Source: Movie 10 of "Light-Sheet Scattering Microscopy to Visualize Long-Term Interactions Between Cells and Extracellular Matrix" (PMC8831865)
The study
The authors test light-sheet scattering microscopy (LSSM), a label-free method that forms images from elastically scattered light, for filming collagen matrices and the cells inside them, alone or combined with fluorescence.

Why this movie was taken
It is part of the long-term imaging tests. Primary human CD4+ T cells loaded with the dye calcein red-orange (apparently the red channel) are embedded in unlabelled bovine collagen (2 mg/ml) at 37°C. The grey-white channel is apparently LSSM, which can show both collagen and cells. Stacks of 98 slices, 2 µm apart, were taken every 3 min; the clock runs from 0 to 8 h (the legend says 10 h). It is a single panel, described as a maximum intensity projection and displayed inside a 3D box. Sample drift was corrected, and T cells were tracked automatically; the small grey spheres and red lines are probably track markers, some lying outside the box. Scale bar 30 µm.

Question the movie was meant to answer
How do T cells in collagen behave over many hours of imaging, and how do the two signals behave over that time?

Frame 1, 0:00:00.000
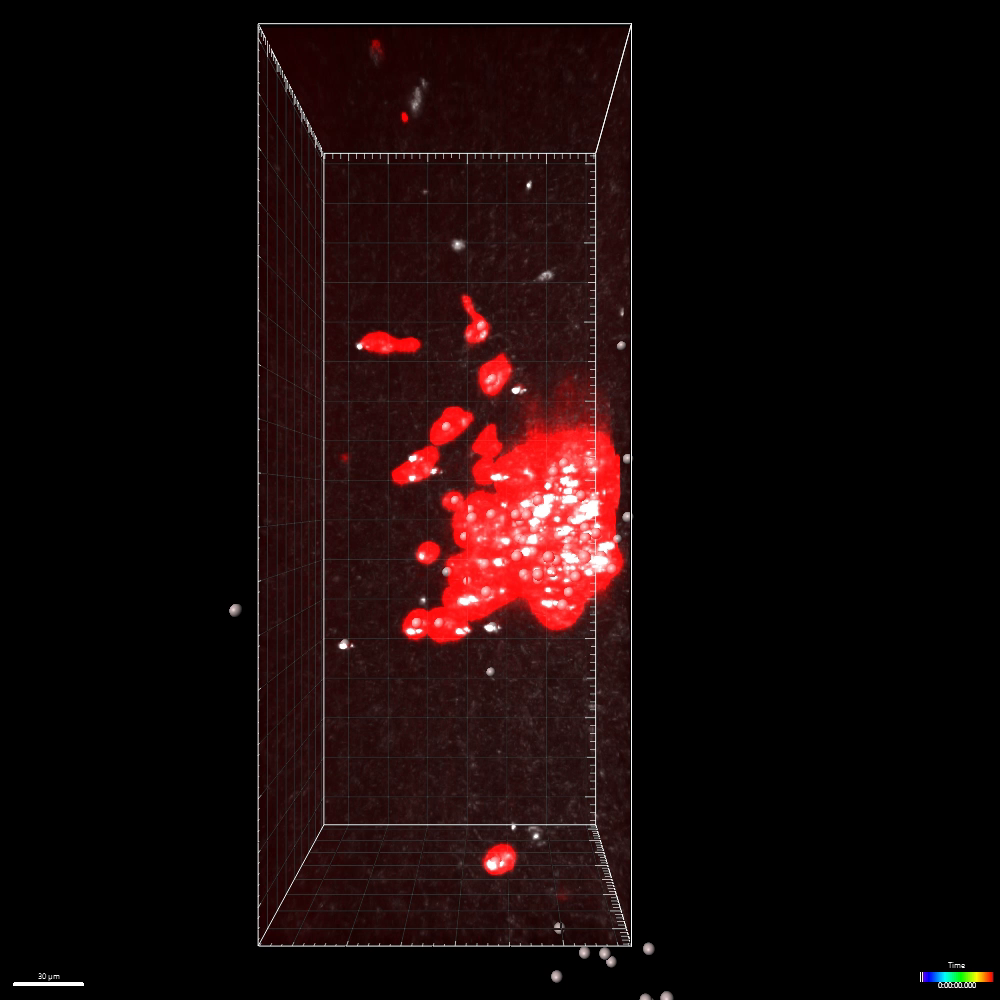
Primary human CD4+ T cells sit in a 3D collagen gel that stands in for connective tissue. In such gels, T cells usually crawl in an amoeboid way: actin pushes out the front, myosin II contracts the rear, and the soft body squeezes through pores with little adhesion or matrix digestion. Calcein red-orange becomes fluorescent when esterases inside live cells cleave it, and an intact membrane holds it in, so its signal reports viable, dye-retaining cells. Scattering needs no dye and reports refractive-index differences, from collagen fibres to granular cell contents. The experiment asks whether the cells keep moving for hours and whether each signal lasts.

At the start, most T cells are packed in one aggregate roughly 70–85 µm across, calcein-loaded and scattering strongly inside, probably because many cell interfaces and granules overlap there. It may be held by LFA-1–ICAM-1 contacts, as in activated T cells, or be a clump left from embedding. Around it, separate cells are already polarized: one is stretched to about 25 µm and another has a narrow extension, shapes typical of crawling, though one frame cannot show movement or direction. Rounder cells are probably less polarized. Scatterers without calcein may be debris or dead or unloaded cells, and the collagen gives only a faint texture.

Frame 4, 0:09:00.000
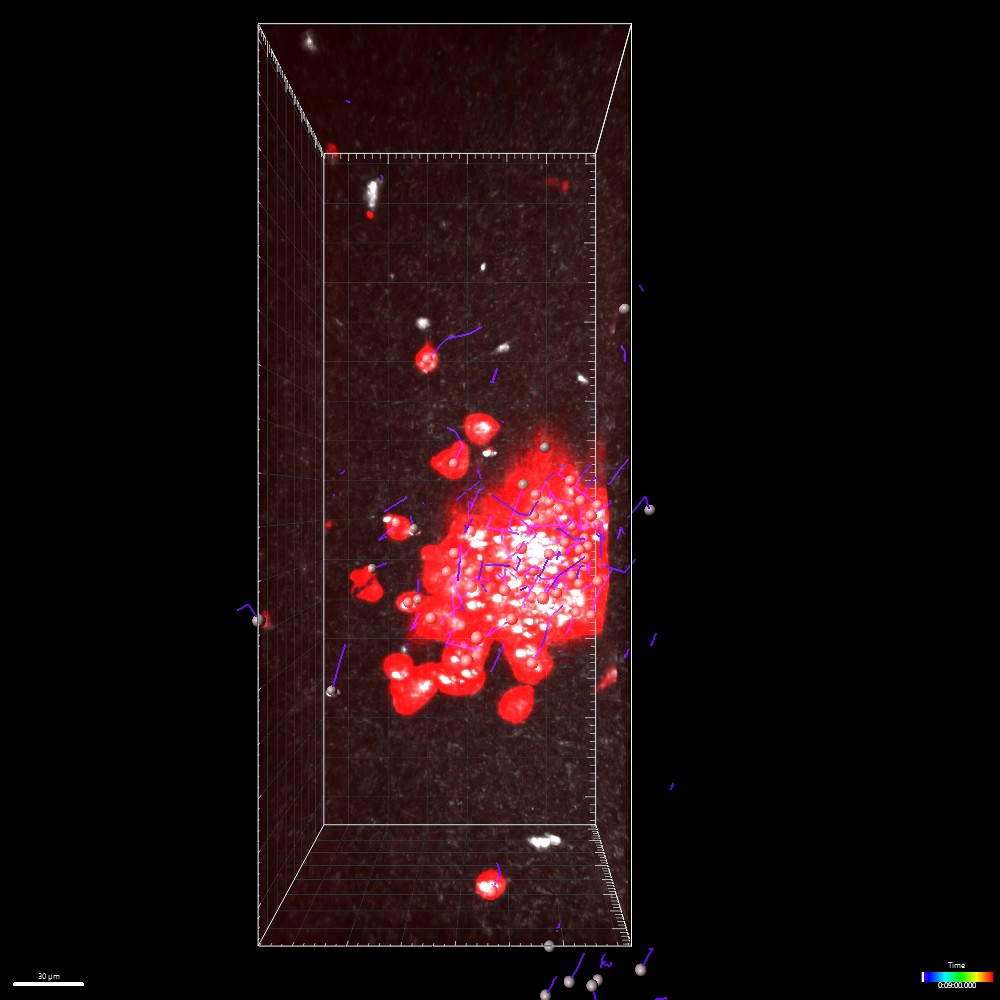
T cells are crawling and reshaping within minutes, but the gel is moving too: calcein-negative scatterers shift together by roughly 20–35 µm, more in the upper gel than lower down. This is probably residual drift or gel deformation, so raw tracks overstate migration. Measured against a nearby scatterer, the cell with the narrow extension still closes about 20 µm in 9 min (about 2 µm/min in projection). Its body moves toward where the extension had pointed, then becomes compact. The extension was therefore probably a leading pseudopod, and roundness here can be a passing phase of crawling.

One cell bulges from the lower edge of the aggregate, stretches away and separates, so at least some contacts are reversible; actomyosin traction probably overcame adhesion. A two-lobed cell that appeared to one side bends and shortens, probably probing pores. The elongated cell disappears, more likely by leaving the volume than by dying, though dye loss is possible. The remaining cells retain calcein.

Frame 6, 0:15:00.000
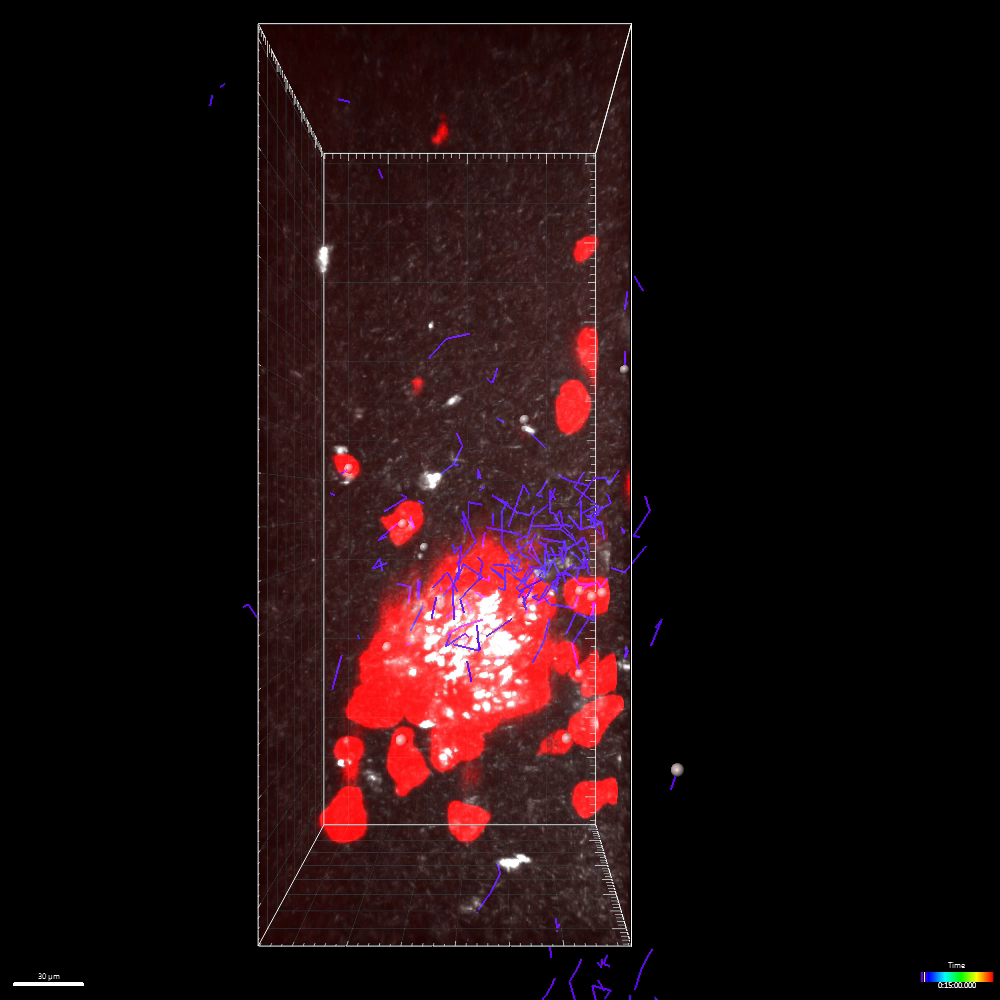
The T-cell aggregate remains one cohesive mass while cells at its lower fringe loosen and separate. Cells bridged together there at 9 min part into discrete bodies. One becomes tapered, and another turns from oval to angular and back to compact as its gap from the mass widens. This fits the reversible contacts already noted, with actin protrusions probably probing the collagen while rear contraction peels adhesions off, although gel shear could widen gaps too.

Most displacement is passive. In the last 3 min the aggregate and many separate cells shift together by roughly 25–30 µm, too far and too uniform for crawling, while many calcein-free scatterers move only about 10 µm. Different depths of gel are probably displaced unequally, so a scatterer is a fair reference only at a cell's own depth, which makes the earlier 2 µm/min tentative. Several calcein-bright cells now line one side, probably carried into the volume. The round cell near the bottom loses its calcein signal, leaving faint scatter: it probably left the volume, though dye loss remains possible.

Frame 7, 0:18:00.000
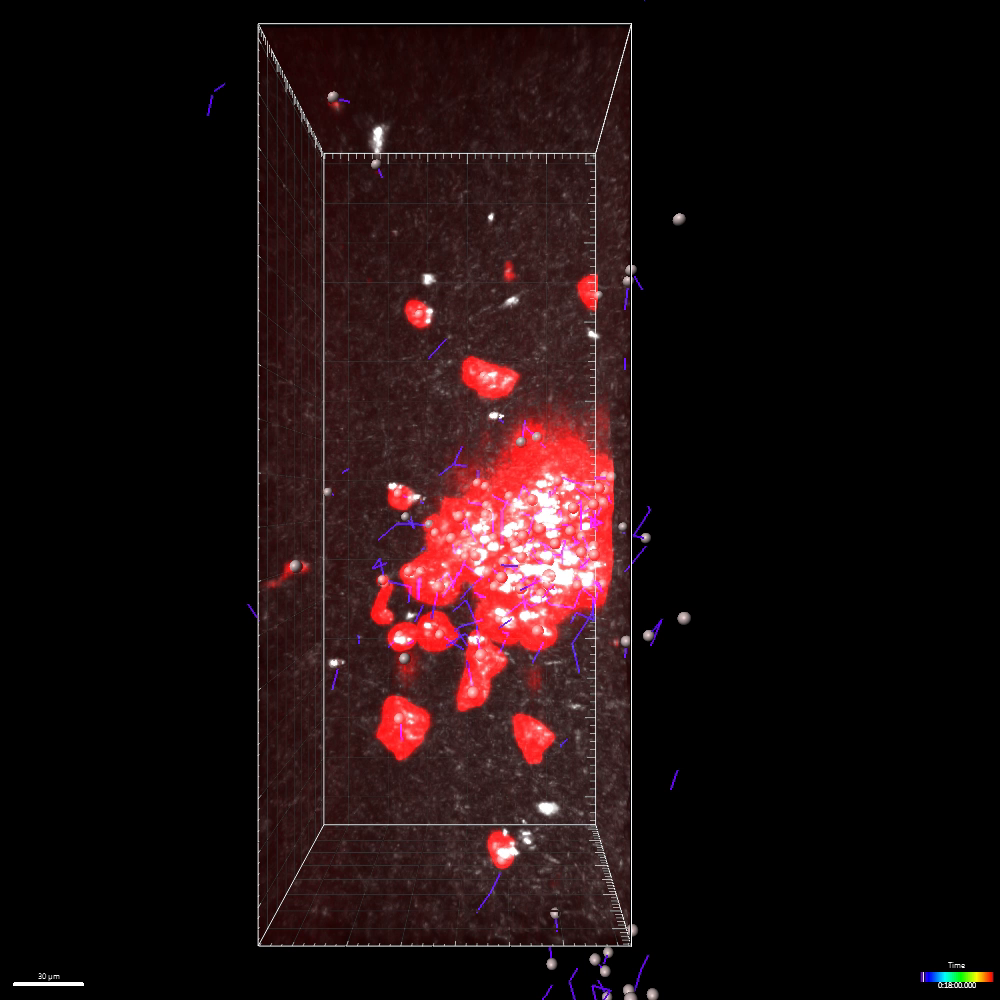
The T-cell aggregate loosens along its lower margin, where a cleft now separates two lobes, and rounded cells sit just beyond one of them. One round cell probably came from that margin, as local contacts gave way to actomyosin pulling, though rotation of the clump could also expose a gap. The tapered cell below becomes elongated and two-lobed, while the large round one beyond turns angular, both consistent with cells probing pores. A newly visible cell trails a thin calcein-filled process, probably a polarized crawler, but its direction is unknown.

Displacement is again mostly passive, but it reverses. The aggregate and a scatterer in the upper gel swing back by about 55 µm in 3 min, which returns the aggregate almost to where it started, while a scatterer near the bottom returns by only about 30 µm. The gel may have recoiled, or the sample or its drift correction was reset. The cells lining one side largely leave again with this swing. The round cell near the bottom reappears with its calcein, so it had left the volume rather than died. The aggregate's flat side lies at the volume boundary, so probably only part of it is seen.

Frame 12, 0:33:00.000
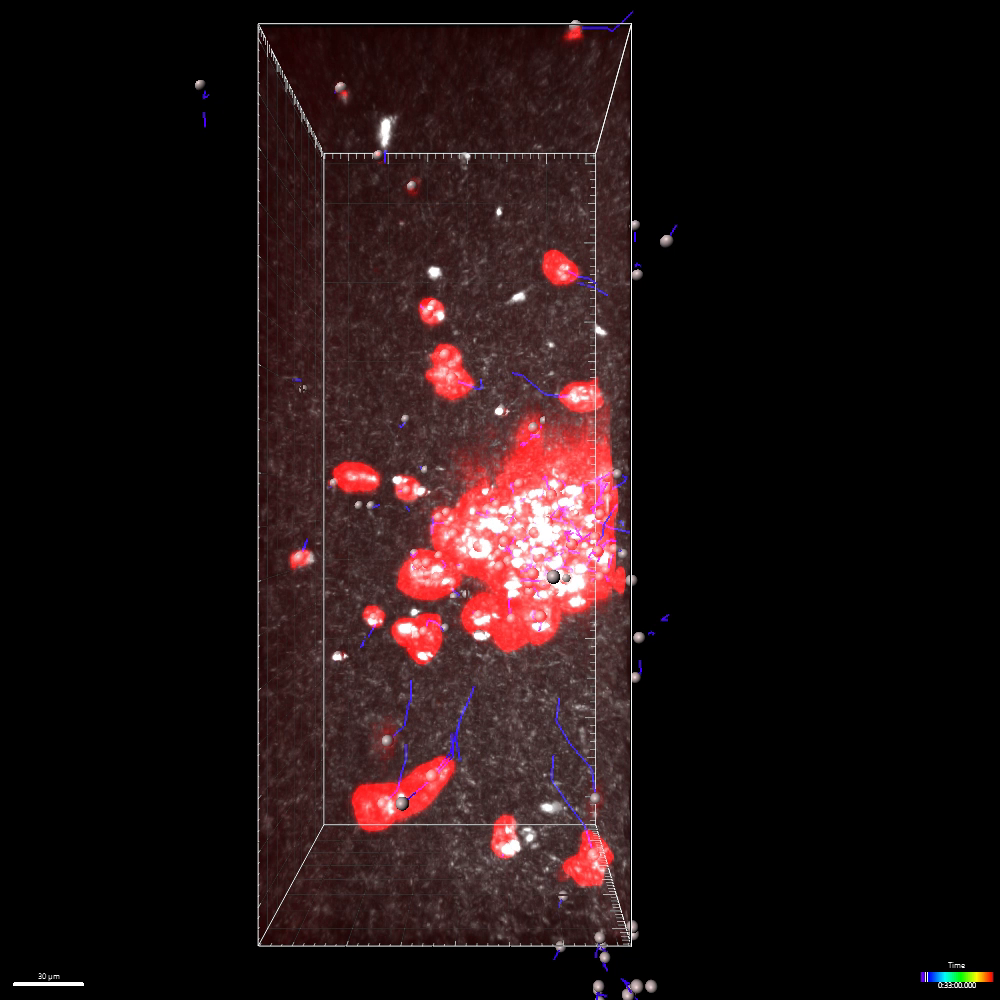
The T cells are now clearly migrating under their own power: calcein-free scatterers and the aggregate stay within a few µm, while individual cells leave in different directions. The two-lobed cell at the lower margin stretches, pulls free and travels about 45 µm in 15 min (about 3 µm/min in projection). Its front briefly forks, probably as competing pseudopods test neighbouring pores, then it presses against the large cell ahead, itself displaced about 35 µm. Whether they adhere is unclear. Another lower cell covers about 55 µm. These speeds make the earlier tentative 2 µm/min plausible.

Above the aggregate, an apparently single body resolves into two cells that move apart, more likely touching neighbours than a division. Another cell leaves the aggregate's flank, then turns partly back. The cell with the thin process rounds up almost in place, so that process may have been a retracting tail. Two scatter-rich cells barely move despite retaining calcein: dye retention does not imply motility. The aggregate's core remains cohesive as cells leave its edge.

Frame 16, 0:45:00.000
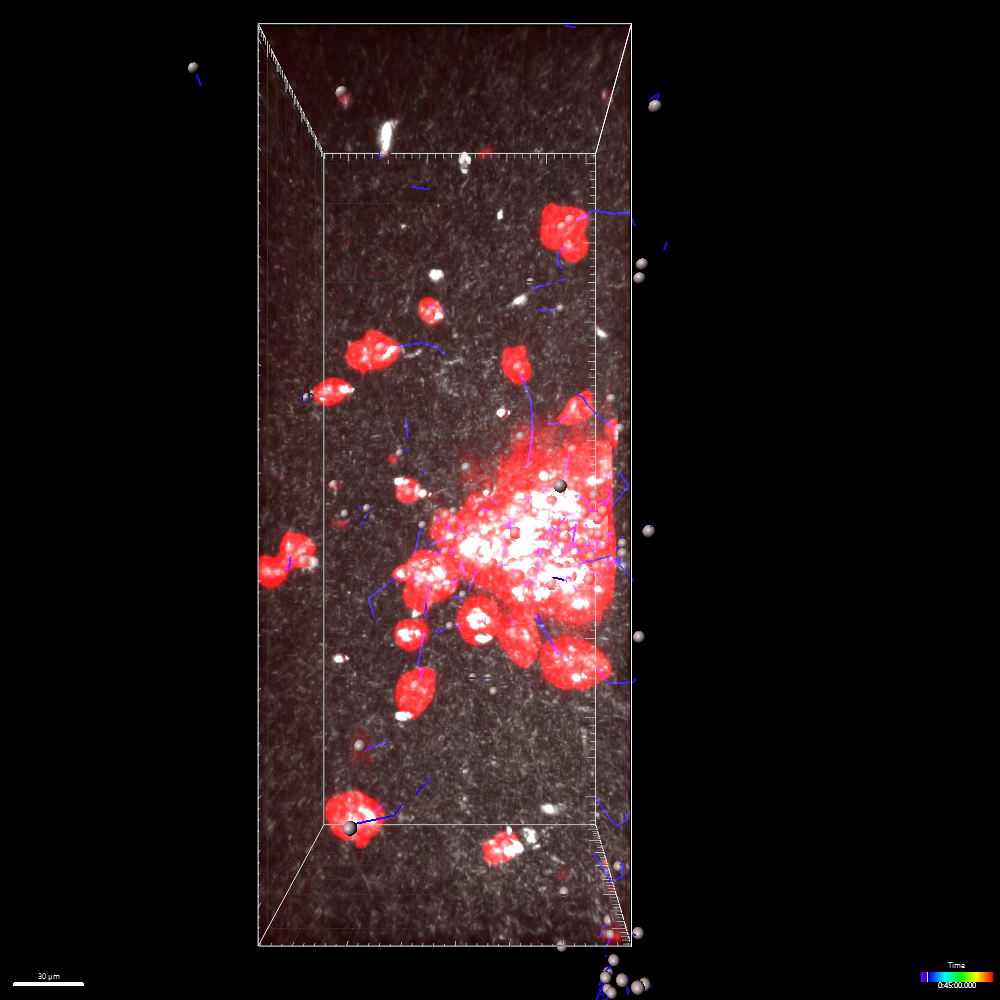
The aggregate now both sheds and gathers T cells, as expected of short-lived contacts between crawling cells. The gel is nearly still: calcein-free scatterers shift only 1–2 µm, so these displacements are mostly active. A cell bulges from the upper margin for several minutes, then pulls free and moves away at about 4–5 µm/min in projection, so breaking contacts probably delayed it more than the collagen did. Meanwhile a cell enters from the side and meets one at the lower margin; their outlines merge, and near the top another arrival joins a resident cell. Projection cannot distinguish adhesion from overlap.

One cell of the lower pair crawls off (about 2 µm/min) while its neighbour stays. The larger cell above the aggregate covers about 35 µm, and brighter fibres become visible where it had been, perhaps collagen bundled by traction or simply unmasked. The pair near the bottom becomes one outline, through overlap or exit.

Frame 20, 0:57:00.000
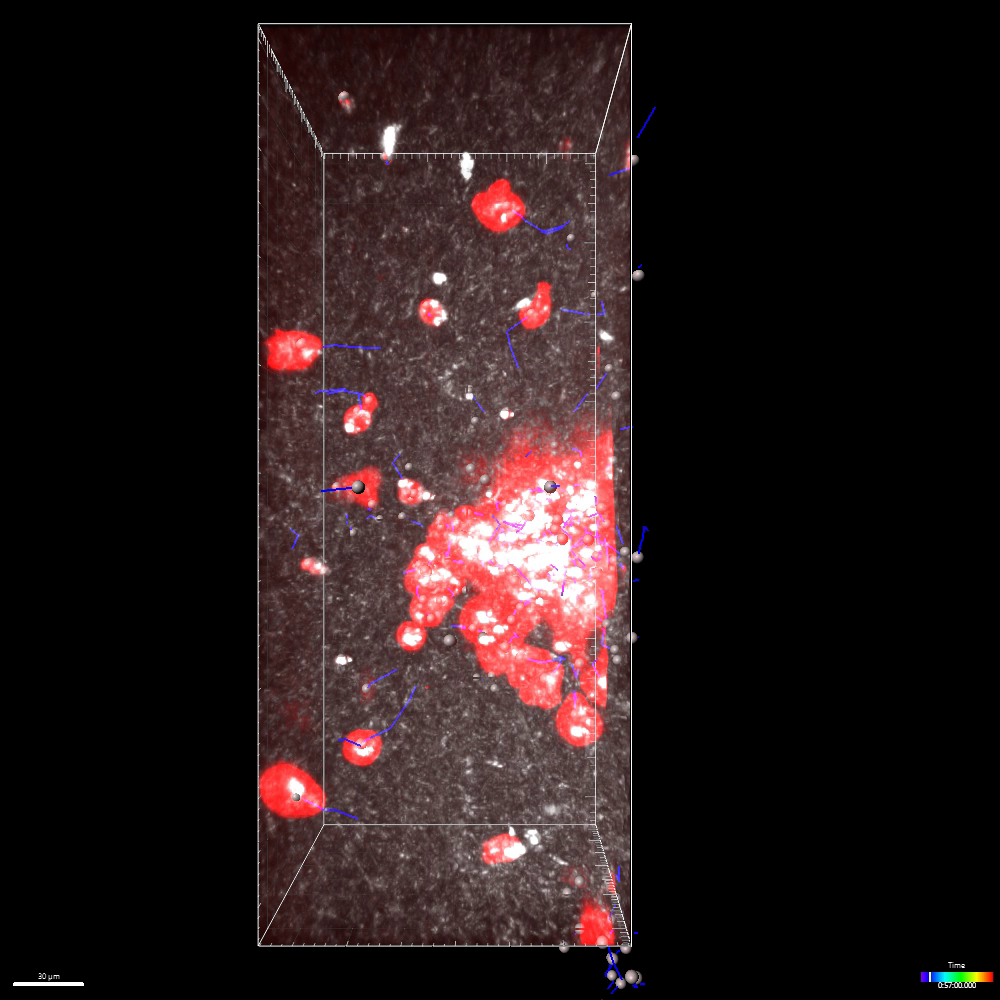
The T cells at the aggregate's lower margin now advance together rather than one by one. The large outer cell stretches to a taper, neighbours follow, and by 57 min a connected strand reaches about 25 µm farther out, with a gap behind it and a rounded cell at its tip. Probably each cell pulls on the collagen while still bound to its neighbours, although overlap in projection could mimic contact.

Calcein-free scatterers shift only about 2 µm, so the separate cells' movement is active: several cover 25–35 µm (2–3 µm/min), and one small cell turns back on its course. At the far side, a calcein-filled body thins to a bent thread between two swellings, probably one cell squeezing through narrow pores, then vanishes within 3 min, most likely by leaving the volume. The dim triangular cell appearing nearby may be a different one. Scatter-rich cells still stay put. Bright fibres remain above the aggregate after the crawler has gone, so if traction bundled them, the change was not immediately elastic.

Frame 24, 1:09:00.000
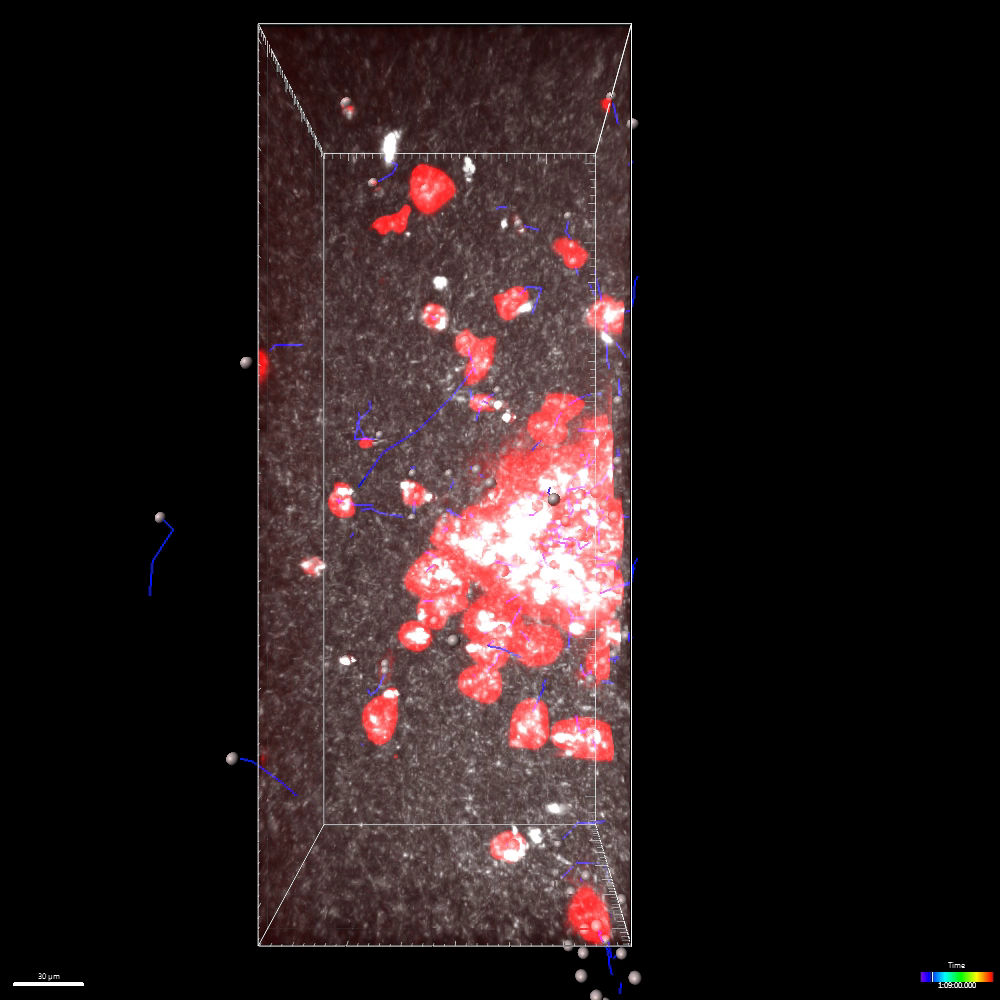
The strand of T cells at the aggregate's lower margin breaks up, which weakens the idea of sustained collective migration. Within 3 min its outer two cells stand apart; the inner one then moves about 15–20 µm farther out, bending on the way, while the tip cell broadens and becomes angular. Behind them another lobe pushes out, probably a neighbour losing its contacts. At the upper margin a small cell appears just outside and then merges with the outline, more likely an arrival than a departure.

The dim triangular cell proves a fast crawler: it elongates and covers about 70 µm in 12 min (about 6 µm/min) past the bright fibres, while calcein-free scatterers shift only 2 µm. Fibre guidance is possible but untested. The round lower cell becomes pear-shaped and doubles back.

Two large cells cross the volume's side face, being progressively cut off while still calcein-bright, so exit rather than death explains these losses.

